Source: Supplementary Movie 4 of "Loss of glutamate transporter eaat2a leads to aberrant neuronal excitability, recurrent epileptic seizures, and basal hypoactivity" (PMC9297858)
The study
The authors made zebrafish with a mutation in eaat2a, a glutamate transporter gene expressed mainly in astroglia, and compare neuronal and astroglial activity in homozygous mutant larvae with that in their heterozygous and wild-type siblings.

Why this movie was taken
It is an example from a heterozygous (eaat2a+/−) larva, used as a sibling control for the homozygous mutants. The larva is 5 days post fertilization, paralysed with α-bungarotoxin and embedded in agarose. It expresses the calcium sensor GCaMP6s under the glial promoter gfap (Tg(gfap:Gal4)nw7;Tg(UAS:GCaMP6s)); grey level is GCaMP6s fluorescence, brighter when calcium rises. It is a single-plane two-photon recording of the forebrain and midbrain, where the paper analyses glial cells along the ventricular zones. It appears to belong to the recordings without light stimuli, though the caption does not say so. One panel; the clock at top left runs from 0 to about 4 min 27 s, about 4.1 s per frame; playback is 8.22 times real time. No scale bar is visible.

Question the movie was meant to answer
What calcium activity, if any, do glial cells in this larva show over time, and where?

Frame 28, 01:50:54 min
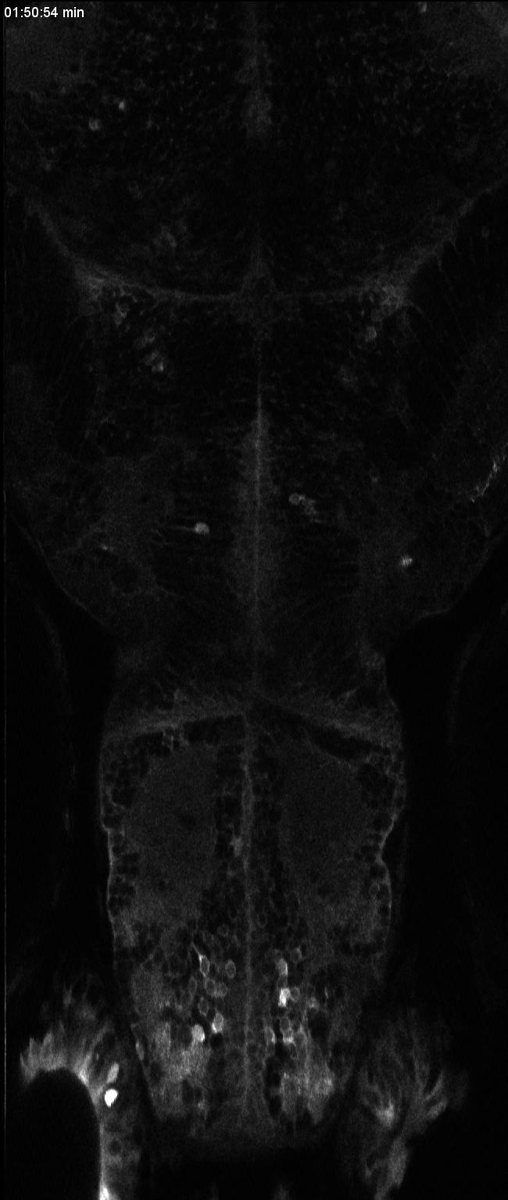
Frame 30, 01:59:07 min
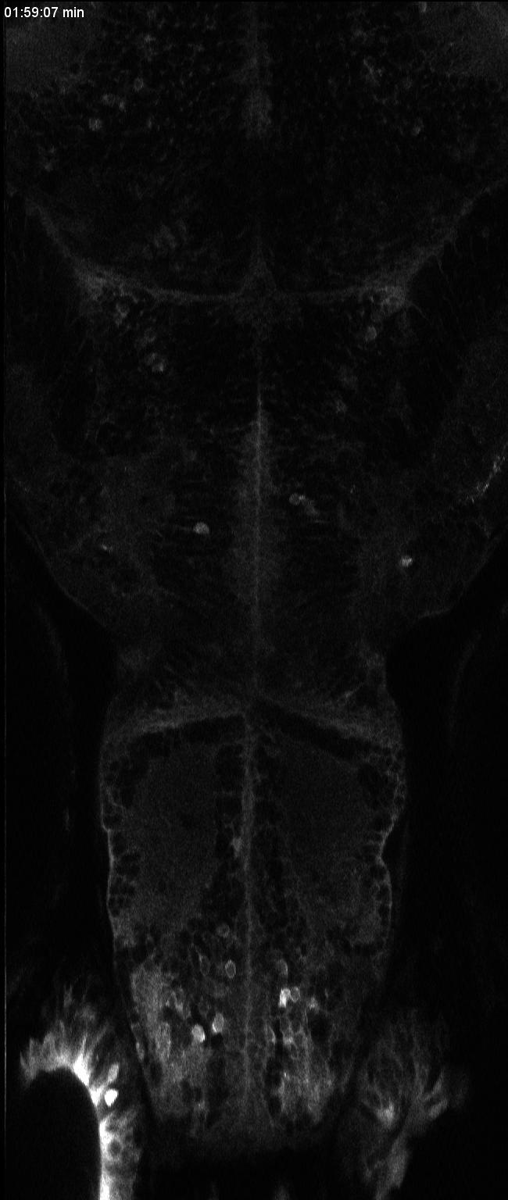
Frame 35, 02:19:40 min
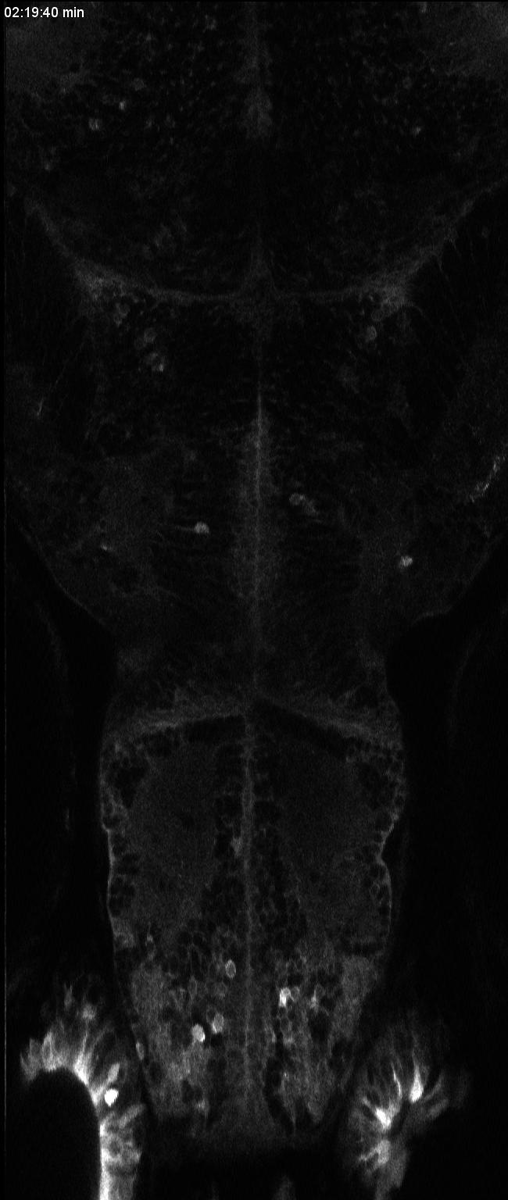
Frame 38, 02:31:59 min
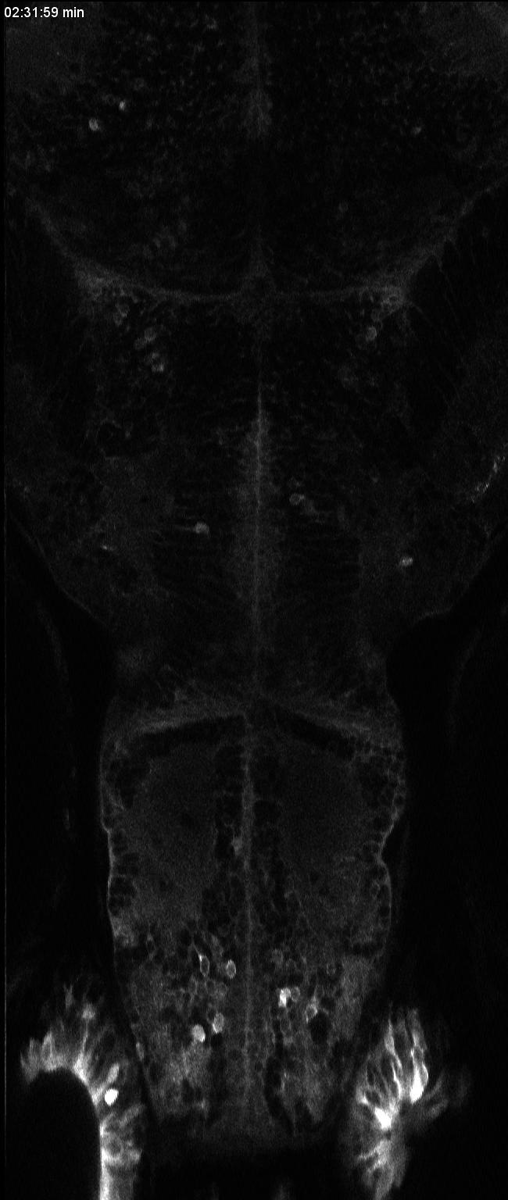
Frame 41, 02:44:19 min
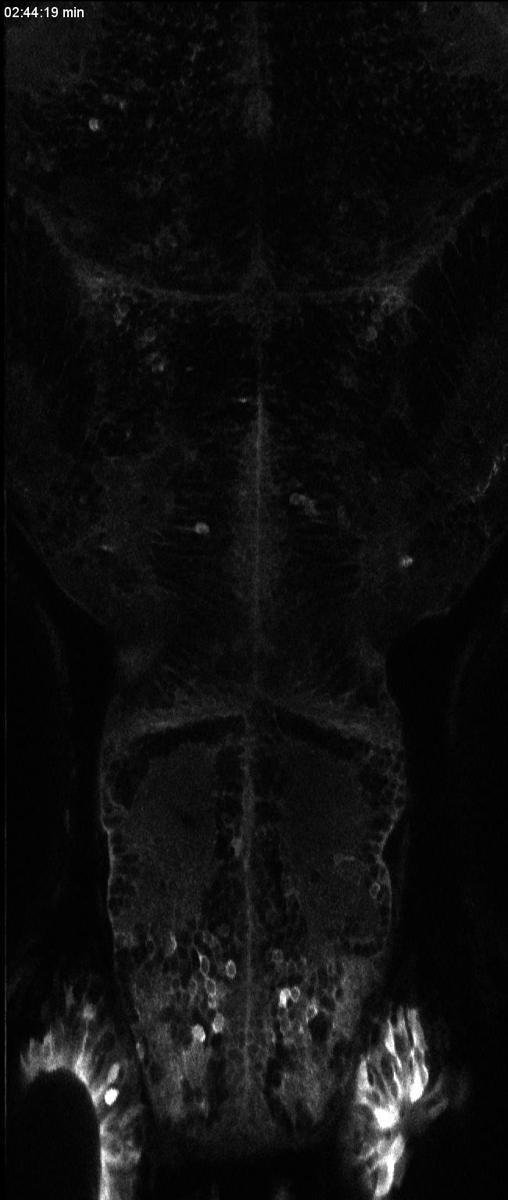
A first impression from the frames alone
Minutes-long calcium surges in gfap-driven olfactory pit cells, one pit after the other. Seen: the first pit is bright at the start, dims until about 1 min 51 s, surges by 1 min 59 s, surges again near 3 min 40 s and rises at the end. The second pit is dim until 2 min 16 s, flares in about a quarter of its labelled lining, spreads to over half within about 8 s, peaks near 2 min 57 s and is still raised at the end. No stimulus is described. The signal outlines dark oval profiles without visible movement. Inference: supporting (sustentacular) cells may wrap unlabelled sensory neurons and respond to them, or release calcium from stores; the slow decay fits non-neuronal calcium better than single spikes. Labelled sensory neurons, or an odour or water chemistry change reaching one pit and then the other, remain possible. These surges are the largest in the movie and the study's brain-glia question does not address them.

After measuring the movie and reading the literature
Nose support cells surge independently on each side
In one five-day-old zebrafish, cells that look like the glia-like supporting cells of the nose showed three long calcium surges in about four and a half minutes, two in one nostril and one in the other at different times, with an unknown trigger.

The larval nose is lined by sensory neurons held in a scaffold of sustentacular cells, which share properties with glia and epithelium. This movie was made for brain astroglia, but the gfap driver also labels cells in both olfactory pits, and these give its largest signals.

The tests that would settle cause (cell markers, odour and flow control, ATP block, more fish) cannot be run here, and the one other movie showing the pits, a mutant, does not repeat the abrupt event. What follows is 3 surges in 2 pits of 1 larva.

The observation stands. The left pit fades until 1 min 51 s, surges at frame 29, fades, and surges again at frame 54. The right pit is flat for 34 frames, rises nearly fourfold over ten, and has not lost half of that rise 90 s after its peak. Recruitment went from 31% of the right lining to 50% in one frame and 76% by frame 44. The brain did not move, background was flat, and neighbouring fringe changed by 15% at most. Peaks are clipped.

The brightest structures are columns with broad lumen-side ends and thin deep processes around dimmer ovals. This is the form of supporting cells; identity is inferred. The ovals brighten too, less strongly, so a neuronal share is not excluded. In the right pit lumen-side ends jump within one 4 s frame and two deep tips follow 16-20 s later; left-pit delays are unresolved.

The trigger is untested. A lateral forebrain patch on the same side begins to rise before all three surges, which would fit input arriving at one nostril. Against this, the patch was chosen after the first event, held-out steps were not significant, a bulb-like box showed no coupling, the opposite side also rose somewhat at the first event, and forebrain rises occur without a same-side surge. Constant perfusion, mounting stress and self-generated waves all remain possible.

In the mutant, a seizure raised forebrain signal about eightfold; the left pit swelled slowly to 2.6 times and the right barely rose. This argues against light leak but not against brain influence. The elavl3 movies cannot resolve the pits.

The paper analyses only ventricular astroglia; nothing read or viewed mentions pit activity. ATP-evoked apical-to-basal waves in supporting cells are known in tadpole and mouse tissue, and odours activate mouse sustentacular cells through purinergic signalling. Ten searches found no report of such surges in an intact fish nose. I judge it a new case of a known kind. The authors' hour-long recordings of controls and mutants could test it without new experiments.

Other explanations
1. Self-generated supporting-cell wave (ATP, calcium stores), possibly set off by mounting or laser stress. For: abrupt start in scattered cells, lumen-to-base spread in the right pit, as in nucleotide-evoked waves; left pit already bright at frame 1, with saturated cell bodies. Against: does not predict the same-side forebrain rise, but that is weak. About 40%.
2. Odour or water change at one nostril. The dish was constantly perfused and agarose may make flow uneven. It would be a trigger inside the best explanation. Untested.
3. Sensory neurons carry the signal. Against: the strongest signal is in columns around dimmer ovals. For: dim ovals brighten about 2.5 times, and one oval body in the left pit rises 15% and 23% with the two left surges, though blur could do this. About 12%.
4. Depth shift or drift. Against: still brain, mostly stable fringe; one fringe site changed up to about 15%, far below the surge. About 3%.
5. Light leak. Against: in the mutant seizure the forebrain rises about 8 times while the right pit barely changes; background flat. About 1%.
6. Brain activity driving the pits. Against: one mutant pit barely rose in a seizure; for: the other rose 2.6 times. Not excluded as a modulator.

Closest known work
Nearest opened: PMC4040167. In Xenopus tadpole vomeronasal slices ATP evokes store-dependent calcium rises in supporting cells, moving apical to basal; it cites the same in the main olfactory epithelium of tadpole and mouse. Same: cell class, direction. Left as new: no applied agonist described, intact animal, zebrafish, left and right pits compared, minute-scale duration.
PMC3176191 (opened): odour exposure raises CREB phosphorylation in mouse sustentacular cells through purinergic receptors; reviews calcium release from IP3 stores. Same: neuron-to-supporting-cell link. Differs: not live calcium imaging of the intact nose.
PMC6707163 (opened by keyword): seizure and glia study in zebrafish cited by the source paper for this line; olfactory words found only in references.
PMC7952648 (opened by keyword): cell types of the larval zebrafish olfactory epithelium including sustentacular cells; no supporting-cell calcium found.
PMC8455828 (abstract only): spontaneous supporting-cell calcium transients, some apical to basolateral, in neonatal mouse ear.
PMC12185977 (abstract only): sustentacular cells as glia-like cells affecting odour responses.

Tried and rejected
Drift and focus: rejected as the main cause. Repeated frames: none. Optical leak: rejected. Posterior forebrain and bulb-like boxes: no significant same-side coupling; only 2 overlapping lateral boxes of 4 passed. Event-1-only region on held-out events: right direction, not significant by step. Mutant pits: no abrupt whole-pit surge; however 94% and 80% of blocks vary more than twofold between low and peak, including slow declines, and the median largest 8 s rise is 0.85 and 0.69 of base against 1.64 in the control right pit, so slow variation is common. Left-pit lumen-to-base delay: below one frame, not taken as a wave. A strip between right pit and forebrain rises 20 to 64 in the right surge; whether it is brain edge, nerve or pit is unresolved, so the right forebrain patch may not be fully independent of the pit. elavl3 movies: pits not resolvable.

